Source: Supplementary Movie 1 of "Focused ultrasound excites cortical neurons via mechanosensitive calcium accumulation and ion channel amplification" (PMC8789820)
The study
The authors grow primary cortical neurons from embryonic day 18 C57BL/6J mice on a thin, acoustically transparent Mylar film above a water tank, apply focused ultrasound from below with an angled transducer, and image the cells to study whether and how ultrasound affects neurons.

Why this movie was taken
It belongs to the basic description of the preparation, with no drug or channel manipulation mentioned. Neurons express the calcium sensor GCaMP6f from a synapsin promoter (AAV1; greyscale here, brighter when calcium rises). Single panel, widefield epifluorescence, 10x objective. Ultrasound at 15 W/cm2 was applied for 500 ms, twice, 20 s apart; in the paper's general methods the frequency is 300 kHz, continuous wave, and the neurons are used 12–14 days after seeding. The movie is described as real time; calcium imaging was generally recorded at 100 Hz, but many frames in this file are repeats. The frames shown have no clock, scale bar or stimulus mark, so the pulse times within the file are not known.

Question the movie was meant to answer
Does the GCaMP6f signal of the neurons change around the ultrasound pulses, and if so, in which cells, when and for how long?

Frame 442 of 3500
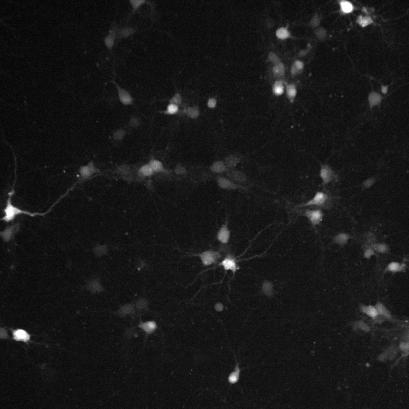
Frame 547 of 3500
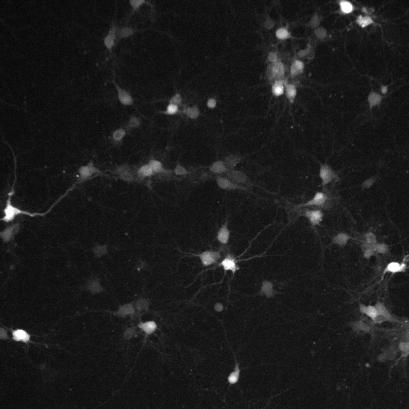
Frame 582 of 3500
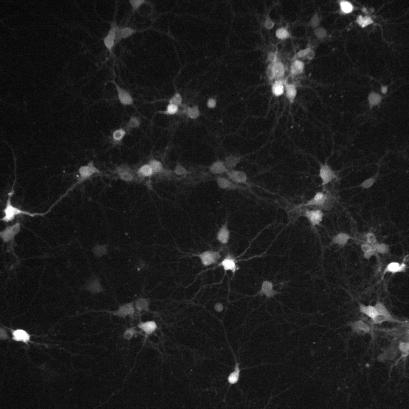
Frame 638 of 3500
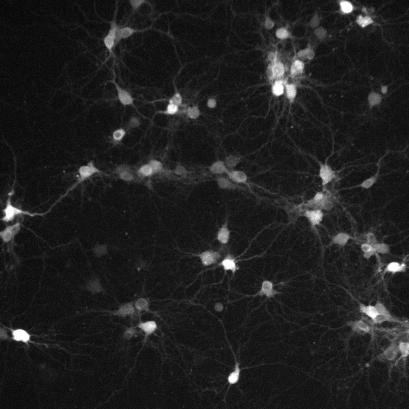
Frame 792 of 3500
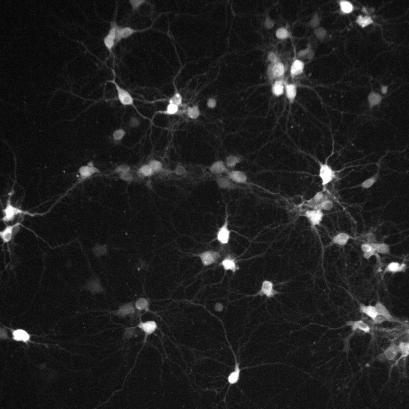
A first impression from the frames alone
A rhythmically active neuron appears to quieten for several seconds after the shared response, then resumes. Seen: before the first pulse this neuron has a very bright soma, thick neurite and ascending process, with small repeated rises about once a second. From about 792 to 1597, soma and thick neurite are clearly dimmer than before the pulse. They brighten again from about 1697-1793, and small rises a little over a second apart are noted again by 2136. Its thick neurite also loses signal late after the second pulse (by 3382). Inference: the shared response may silence an intrinsically rhythmic neuron through recruited inhibition, a slow calcium- or sodium-dependent afterhyperpolarisation, or Na/K pump activity. That would be an inhibitory after-effect hidden under the obvious excitation. A slow decay from activity before frame 1 is the main rival.

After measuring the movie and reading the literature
One rhythmic neuron pauses seconds after ultrasound response
One cultured neuron that pulses with calcium about once a second is boosted by ultrasound, then stops for nearly eight seconds starting about four seconds later and restarts abruptly; a shorter pause follows the second ultrasound pulse, but one cell and two pulses do not show that ultrasound caused the pauses.

Three limits come first. One neuron and two pulses support this finding. A simple test of whether its two pauses are tied to the ultrasound came out unconvincing: random timing places both within 6 s after a pulse a quarter of the time. And the only other trace that was clearly rhythmic beforehand kept going.

What is seen is clear. At the left edge lies a neuron already busy before ultrasound. Its thick neurite and ascending process rise together about every 1.1-1.3 s on a raised, flat calcium floor. The soma is saturated, so four unsaturated parts were measured. The first reader's timing needs correcting: the first pulse adds calcium, and rhythmic rises continue until 9.55 s, about 4 s after the pulse. They then stop for 7.8 s. Calcium decays as one exponential, within frame noise, to about a third of its old floor, and the rises restart abruptly at 17.3 s. Synthetic events of ordinary size were found in 85-100% of trials in that gap; small ones would be missed. After the second pulse there is a 3.1 s gap, only slightly longer than the longest other interval at the strict threshold (2.94 s). Drift, bleaching and lighting do not explain the silence.

Cause and mechanism are untested. A slow brake inside the cell fits the delay and duration known for afterhyperpolarisations elsewhere. But several neighbours are also quiet at about 10-17 s and restart at 17-24 s, as a network lull would give, although population drive was just as low before the pulse. ROI 55 shows several-second gaps throughout, including before ultrasound, so spontaneous pausing is a serious rival. These three are close to equally likely.

The paper neither shows nor, in the passages found, describes such a pause. Some group-mean calcium traces dip below baseline after ultrasound (Fig 5c-e, Fig 6b, Supp Figs 3e, 9b), others do not (Fig 4, Supp Fig 4b). Its population voltage traces show no clear after-hyperpolarisation. I therefore do not claim that the pause explains those dips.

Conclusion: observation confirmed with corrected timing; whether the shared response silences this neuron cannot be told. Post-burst silence is a known kind of event, and what is left as new is one well-resolved example. Sham pulses, longer baselines and many rhythmic cells would decide it.

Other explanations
1. Network lull, loss of drive or recruited inhibition (about 30%). For: cells 13, 16, 1, 11 and 14 have no and cell 30 almost no rising frames in 10.5-17 s, restarting at 19.6, 19.3, 17.8, 20.9, 23.8 and 17.0 s; population positive drive 0.021-0.026 at 9.7-17 s, then 0.040-0.042 at 17-22 s; second-long low excitability after evoked bursts is known in cortical cultures. Against: drive before pulse 1 was equally low (0.0275), so the lull may just be the baseline; ROIs 27, 55, 62 are active in the gap; no event synchrony. Recruited inhibition has no direct evidence; cell types are unknown.

2. Spontaneous on/off cycle unrelated to the pulses (about 30%). For: phase test P=0.25; gap onsets 21.1 s apart; cells 13 and 30 alternate bouts and quiet; ROI 55 has gaps of 3.1-5.5 s throughout, including one before pulse 1. Against: no gap of 3 s or more in this cell in 4.4 s before pulse 1 or 17.3-25 s, a short record.

3. Depolarisation block (<5%): rhythmic events had resumed for 4 s, then calcium falls cleanly.

4. Slow decay from before frame 1: rejected by the flat floor and sharp restart.

5. Bleaching, focus, label, saturation (<2%): see details.

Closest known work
Nearest opened for the event: PMC4505148 (passages): cultured cortical networks, seconds-long low excitability after electrically evoked bursts. Same preparation class and timescale; network measure, not a rhythmic cell.

PMC8789820 (source, opened): same preparation; mean undershoots in some figures; no single-cell rhythm or pause.

PMC8730529 (opened, passages): CA1 slow AHP, 3-20 s, 25-30 s with pump. Same timescale; voltage measured, electrical stimulus.

PMC5567348 (opened briefly): cultured networks alternate bursts and quiescence; supports the spontaneous-cycle rival.

PMC4908144 (opened, passages): intrinsic slow bursting in cortical layer 6b persists under synaptic block; pause after a stimulus not seen in passages read.

Abstract only: PMC7468258 (neocortical sAHP), PMC9616794 (pump ultraslow AHP, spinal), PMC3915290 (Golgi pacemaker paused by evoked input).

What is left as new: one event-resolved example of a rhythmic cultured cortical neuron pausing after an ultrasound response. My title/abstract searches found no such report.

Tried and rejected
Saturation: clipped soma dropped for four unsaturated parts. Drift, focus, dark level: negligible. Smooth decay from before frame 1: rejected. Loss of sensitivity: rejected for ordinary-size events by injection; a first looser threshold gave noise peaks at about 10-20% of usual height and was discarded. Neighbour bleed-through: neighbouring soma silent before pulse 1 and slow after. Whole-culture silence: rejected.

Generalisation attempted and failed: 18 of 71 traces fall more than 3 noise SD below their late pre-pulse level, but 11 do not rebound before pulse 2; of the 7 that do, only this cell had a flat baseline, the other 6 (2, 11, 13, 14, 16, 30) were already rising or falling by 4.6-15.7 units/s (the printed 'flat pre' label was not actually enforced by the script). With at least 3 events in pre + late windows, 3 of 4 traces (this cell, 13, 16) have none at 9.7-17.2 s and ROI 55 has 3; 13 and 16 are near saturation. Detector hits in saturated or label-covered regions were not used.

